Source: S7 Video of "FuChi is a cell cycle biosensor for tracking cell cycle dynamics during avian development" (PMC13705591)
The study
The authors made transgenic chickens (FuChi) that express the three-part reporter H1.0-Fucci(CA)2, and use cultured cells and embryos from them to follow cell cycle phase during development.

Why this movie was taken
It is part of the whole-embryo live imaging of early development. A FuChi embryo was isolated on filter paper and filmed by light sheet microscopy at 10x, looking at the epiblast surface, from Eyal-Giladi and Kochav stage XII to stage HH4. No treatment is described. Single panel; each image is built from two slightly overlapping scans. Magenta is mCherry-hCDT1 and green is mVenus-hGMNN, both nuclear. By the reporter's design, magenta only means G1, green only means S, and both together (white) means late S, G2 or M. The mCerulean histone label is not described for this movie. One image every 8 min; the printed clock runs from 0 to 1432 min. Scale bar 500 µm. The embryo's orientation is not stated.

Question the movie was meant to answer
How does the distribution of cell cycle phases across the epiblast surface change, if at all, over this period, and does it differ between regions?

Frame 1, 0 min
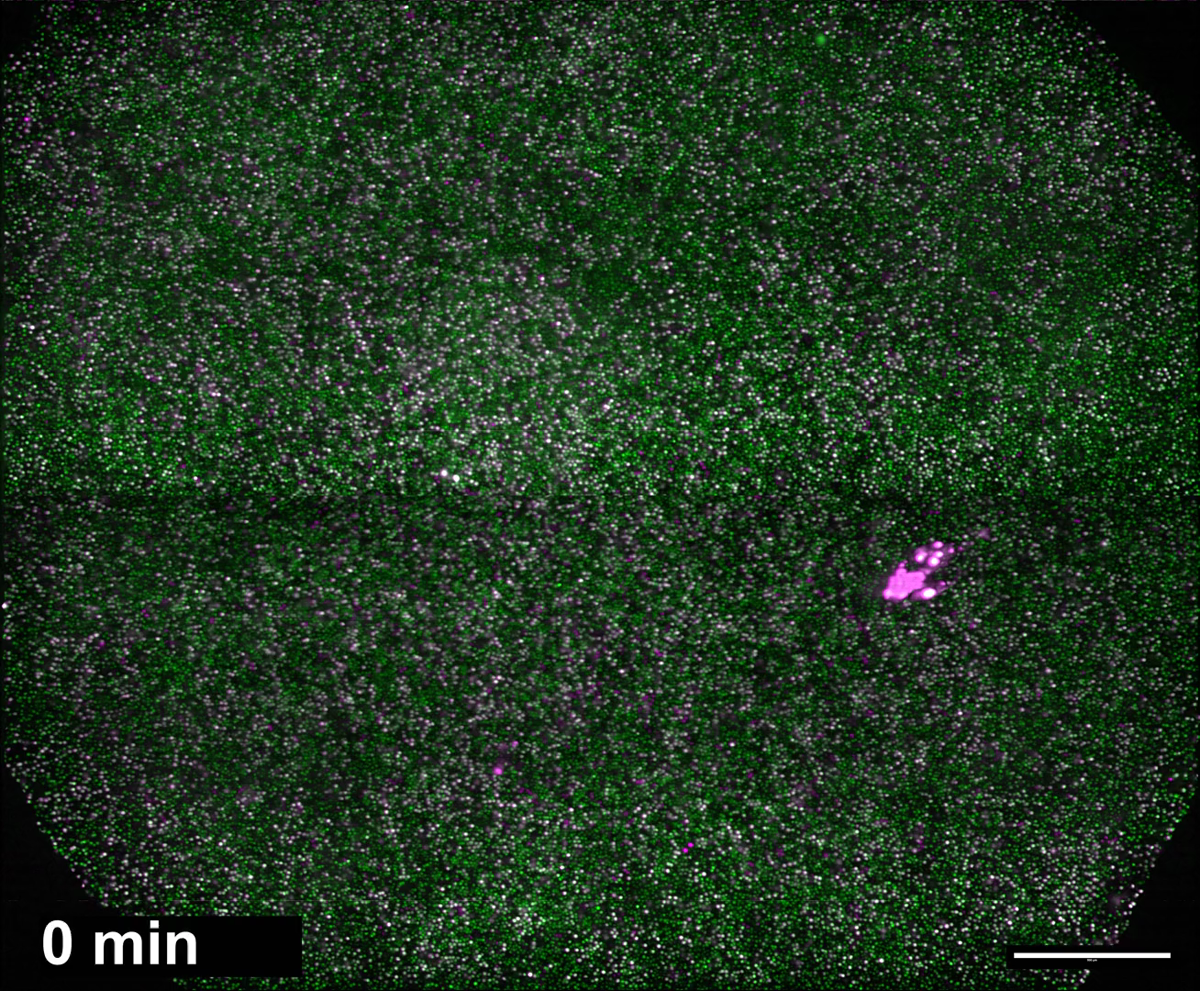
The epiblast is the epithelial sheet on the upper surface of the chick blastoderm, and it gives rise to the whole embryo. In normal development at stage XII, the hypoblast is spreading beneath it from the posterior. Over the following hours, epiblast cells flow toward the posterior midline, form the primitive streak and ingress, while division keeps supplying cells and helps the sheet rearrange. The reporter reads the protein destruction that drives the cycle. CUL4-Ddb1 removes mCherry-hCDT1 during S, and APC/C-Cdh1 removes mVenus-hGMNN from late mitosis through G1. The movie asks whether phase use shifts as the streak forms, and whether it shifts locally.

At the start, the epiblast is weighted toward the end of the cycle. About 60% of detected nuclei carry both reporters (late S, G2 or M), about 30% carry hGMNN alone (S), and under 10% carry hCDT1 alone (G1), although newly divided cells with little hCDT1 could be undercounted. Neighbouring cells still differ, so the bias is not lockstep; either G1 is brief here or much of the population is waiting to divide. No streak or clear phase territory is visible, so the axis cannot be read yet. The brightness step across the middle follows the scan join. The intense hCDT1-channel clump is far larger than a nucleus, so it is probably debris or dying cells rather than a G1 group.

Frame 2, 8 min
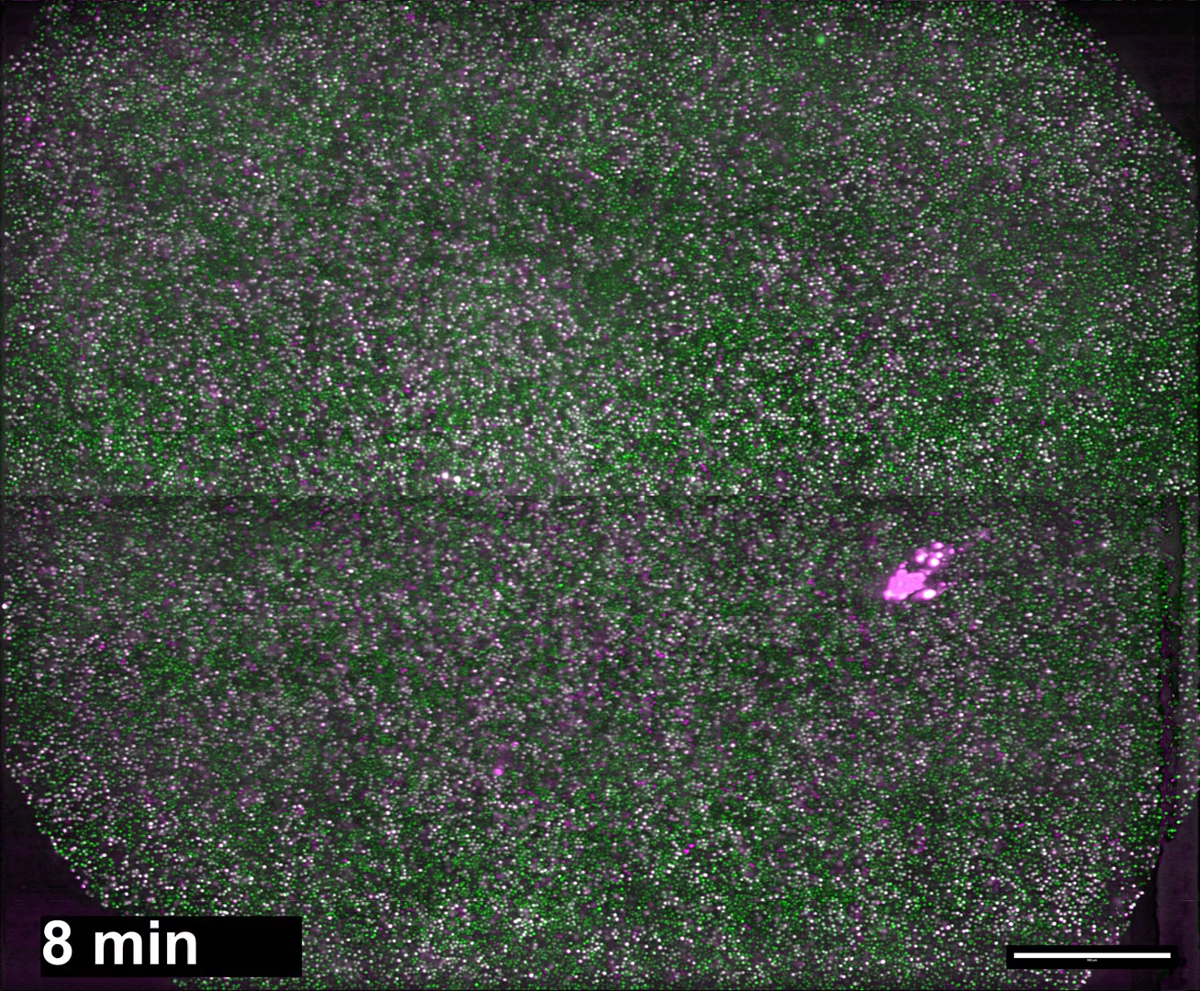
The epiblast has not visibly changed its behaviour in these 8 minutes. The cells keep their mixed pattern of hGMNN-only and double-positive nuclei, and the sheet has not moved measurably, since the bright clump and the neighbouring groups of nuclei stay in place. This fits the timescales: early chick epiblast cells are known to cycle over hours, so only a small fraction should cross a phase boundary between two images. Tissue flow before the streak is also slow, probably no more than about a cell width in this time.

The seemingly larger share of double-positive nuclei is not a synchronised move into late S or G2, because the hCDT1 channel has also risen in the empty space outside the tissue, as a display or background change would do. The dark slit near the margin starts at the scan join and runs straight, so it is more likely an image-fusion fault than a tear in the epithelium.

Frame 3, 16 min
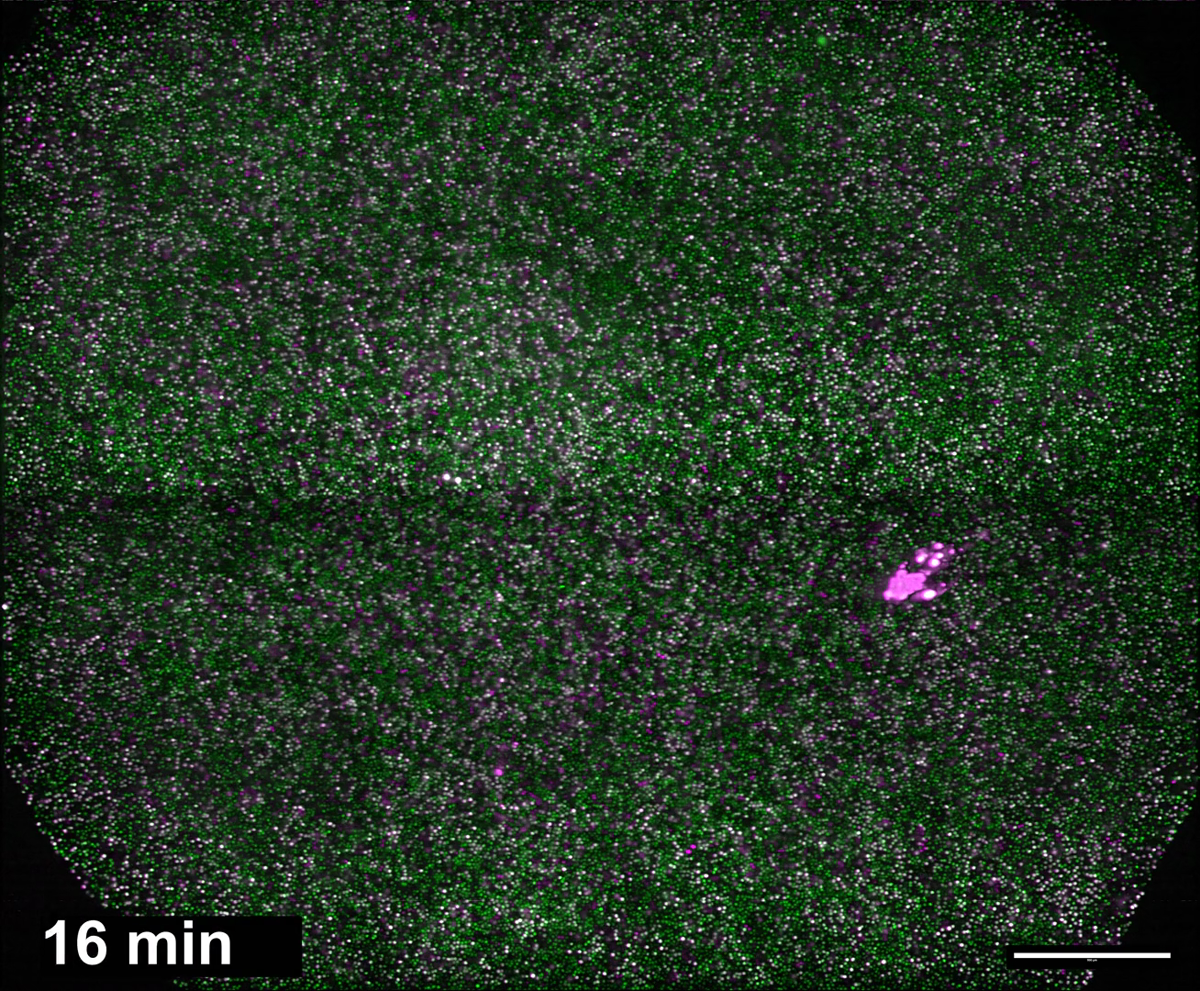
The epiblast is still an intact sheet of mixed phases, with no visible change in its movement or phase use. Closely packed nuclei now continue unbroken across the place where the marginal slit lay. Healing a gap about 50 µm wide and 1 mm long in 8 minutes should have dragged the neighbouring cells inward, yet they stay put. This supports the earlier reading of an image-fusion fault.

The hCDT1 haze has also gone, inside and outside the tissue together, so the apparent return toward hGMNN-only nuclei is not a wave of cells entering S. Neighbouring cells still differ in phase, although most remain in late S, G2 or M.

Some of the sparse hCDT1-only spots look softer and broader than the surrounding epiblast nuclei. They may be G1 cells lying deeper, perhaps in the forming hypoblast, which would make G1 in the epiblast itself even rarer, but this surface view cannot settle their depth.

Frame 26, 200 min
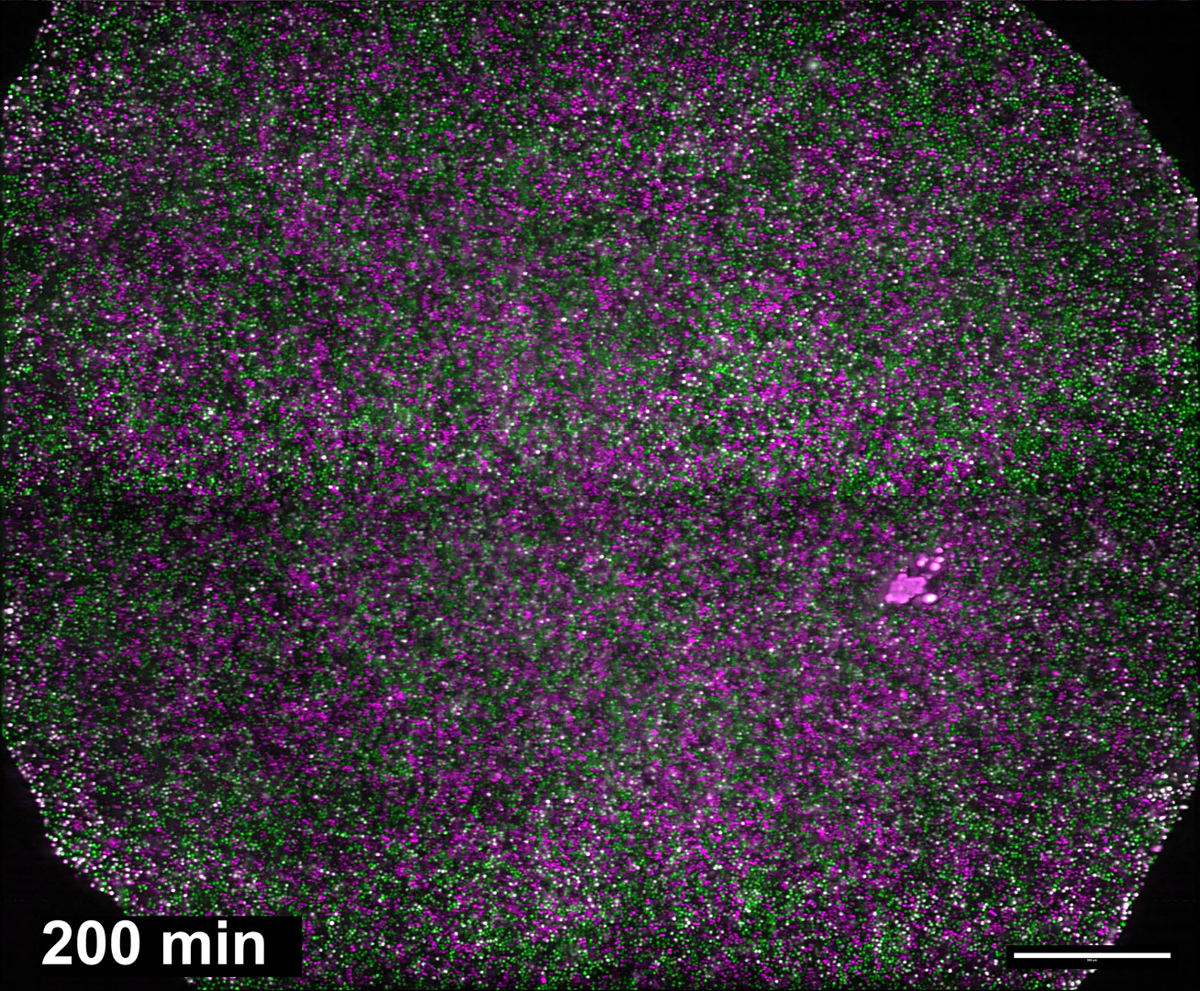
Epiblast cells have divided in large numbers and accumulated in G1 over these three hours. hCDT1-only nuclei rise from about 10% to 37% of those detected, while double-positive nuclei fall from about 60% to 23%. The space outside the tissue stays dark, so this is not the earlier background haze. The cells that began in late S, G2 or M have probably passed through mitosis as a loose cohort, letting APC/C-Cdh1 destroy hGMNN. The hGMNN-only share also edges up, to nearly 40%, so S entry has not stopped and neighbouring cells remain mixed.

The starting bias that this cohort reveals could come from the embryo's history. Chicken blastoderms stored at 12 °C are known to arrest near G2/M (PMC9033001), but this egg's storage is not stated; isolation, warming or normal development could contribute.

The rise shows first in the interior: by about 100 min roughly 35% of central nuclei carry hCDT1 alone, against about 15% in the outer epiblast, which catches up later. Parts of the outer edge have drawn inward by up to about 100 µm and the sheet creeps inward at under 1 µm/min, but no streak is recognisable, so this pattern cannot yet be tied to the embryonic axis.

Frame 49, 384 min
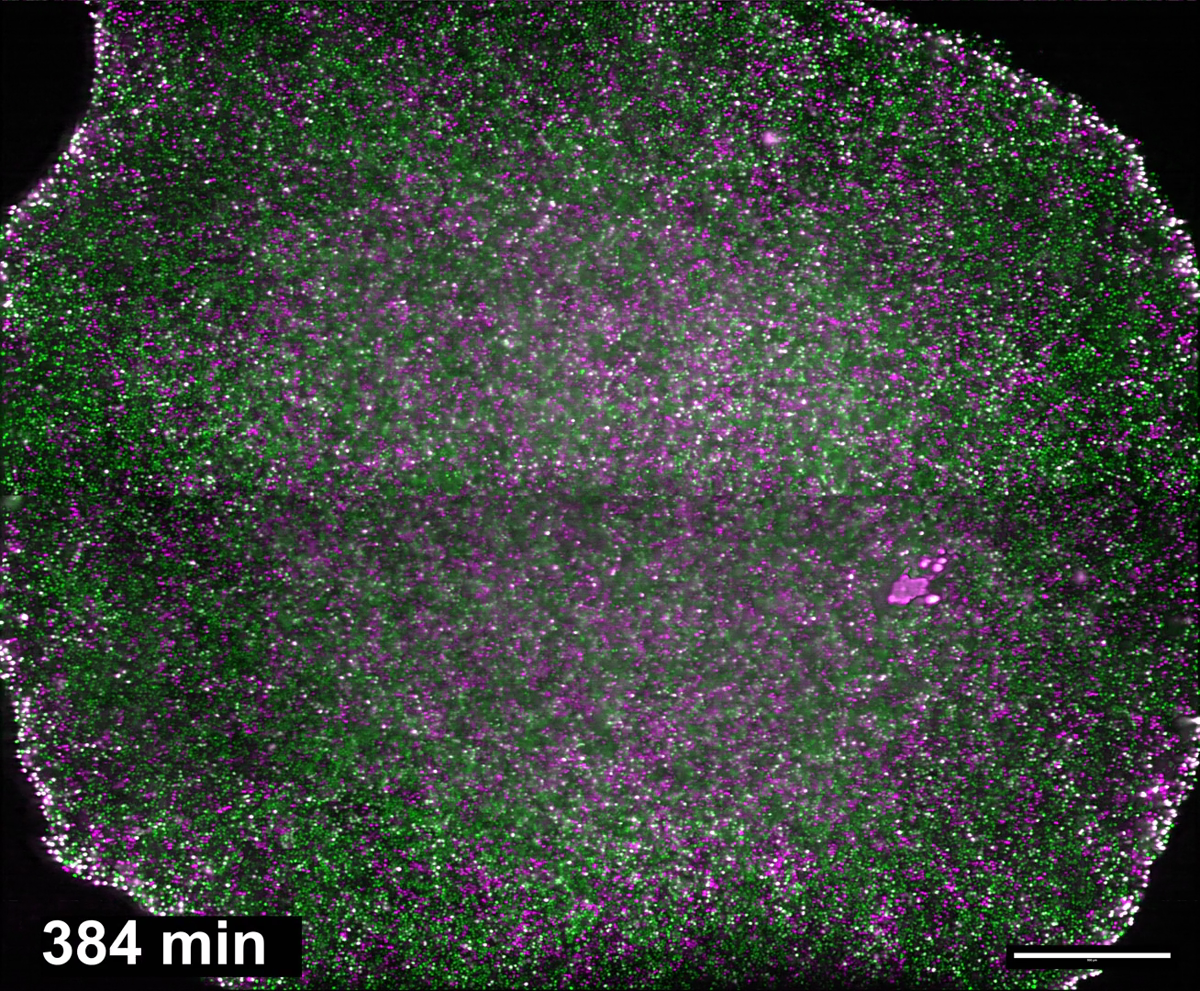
The epiblast begins its large-scale gastrulation flow. From about 290 to 340 min cells move inward, and the interior shrinks in area by roughly 5–8% per hour. By 340–400 min a stream crosses the middle of the sheet at about 1 µm/min and cells beside it curl back the other way, forming the first vortex. Paired vortices of this kind, the polonaise movements, are known to carry cells that will form mesoderm and endoderm to the midline (PMC7511600), so the axis is being laid out although no streak is visible. The margin has withdrawn by up to about 250 µm in places, which fits contraction outweighing epiboly.

The G1 accumulation has levelled off, with hCDT1-only nuclei near 37% since about 230 min. Most regions hold a balance between cells leaving and entering G1. One outer flank is ahead: hCDT1-only nuclei fall there from about 36% to under 30% and hGMNN-only nuclei reach nearly half. CUL4-Ddb1 is probably removing hCDT1 there as replication starts. The plateau argues against a continuing slowdown in G1.

The interior keeps more hCDT1-only nuclei, about 44%, but its nuclei blur into haze, making its phase mix less certain. Double-positive nuclei crowd along the edge, probably because the rim is curling or contracting.

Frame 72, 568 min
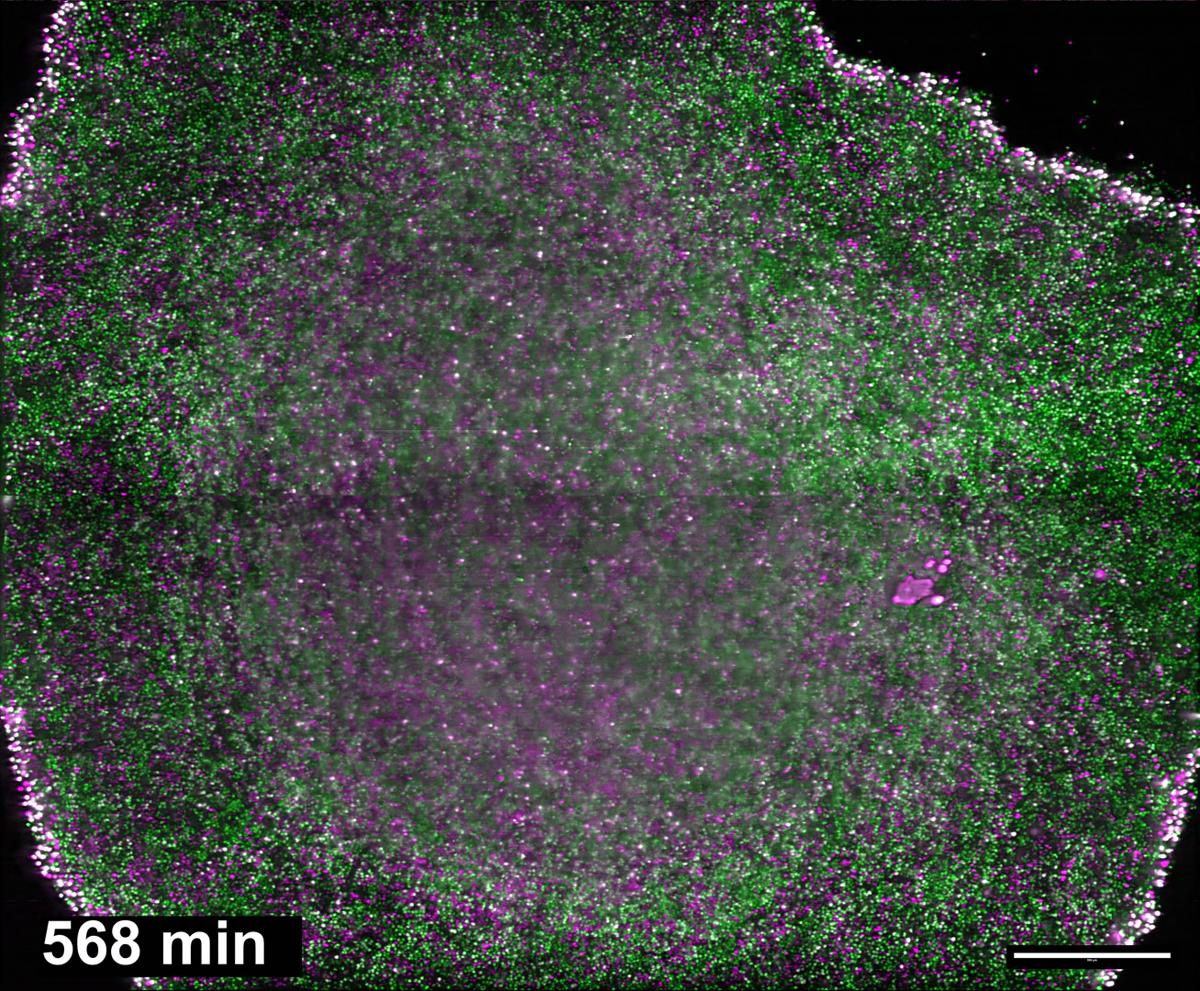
The epiblast is now in full polonaise flow. Cells stream from one crowded flank across the centre at up to 2.7 µm/min, then turn back along both sides in two counter-rotating vortices, the return being faster on one side (about 1.9 against 0.5 µm/min). Cells also close in on that flank from both sides at about 1 µm/min, so its crowding comes at least partly from convergence. By comparison with the known flow (PMC7511600), the flank is posterior and the stream marks the future midline, although no streak is visible. The intense clump stays still while nuclei pass it, so it does not belong to the epiblast.

The cells advance through the cycle across the sheet. hCDT1-only nuclei fall from about 37% to 29%, hGMNN-only nuclei peak at nearly half in the outermost epiblast by 470–520 min, and double-positive nuclei then climb to nearly 30%. Many of the cohort have probably reached late S or G2. The crowded flank shows this most clearly, with hCDT1-only nuclei down to 23% and double-positive nuclei up to 35%.

Interior nuclei blur into a broad, roughly round zone as the sheet loses focus there, so its hCDT1 signal is hard to read. Several stretches of margin spread outward by up to 200 µm, while one recedes by a similar amount and becomes scalloped.

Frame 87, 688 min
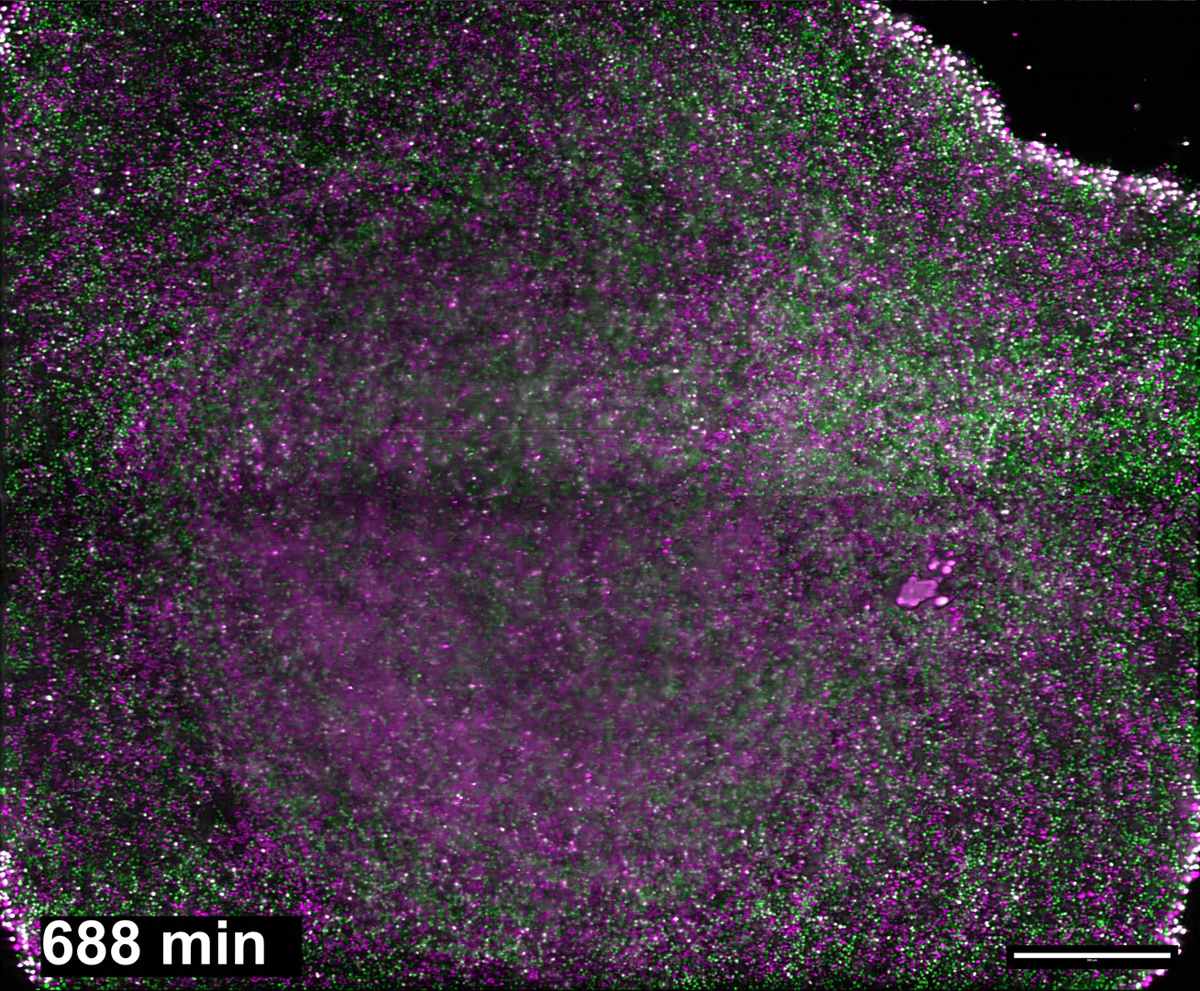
Many epiblast cells have divided and re-entered G1. In the outer sheet hCDT1-only nuclei rise from about 27% to 37%, while double-positive nuclei fall most and hGMNN-only nuclei thin slightly; the space outside stays dark, so this is not background. APC/C-Cdh1 has probably cleared hGMNN from the cohort that entered S earlier. This second G1 rise comes 8–9 h after the first but is shallower, as expected when a loosely aligned population goes round again and drifts apart. A developmental lengthening of G1 could add to it. Other work puts the early chick epiblast cycle nearer 6 h (PMC7511600), so cells here may cycle more slowly.

The crowded posterior flank lags, with only about 30% hCDT1-only nuclei and more hGMNN-positive cells. It remains a broad patch, not a streak.

The vortices continue, with the midline stream slowing to about 1.6–2 µm/min. The sheet now expands instead of contracting, by roughly 7% per hour, and most of the visible margin spreads outward by roughly 100–150 µm, so epiboly is outweighing contraction. The stretch that had receded keeps retreating until about 630 min, then turns outward and smooths. Nuclei look sparser toward the flank opposite the crowded one, as stretching would produce. The roughly 2 mm round zone has a clearer border there and may be the area pellucida rather than simply bowed tissue.

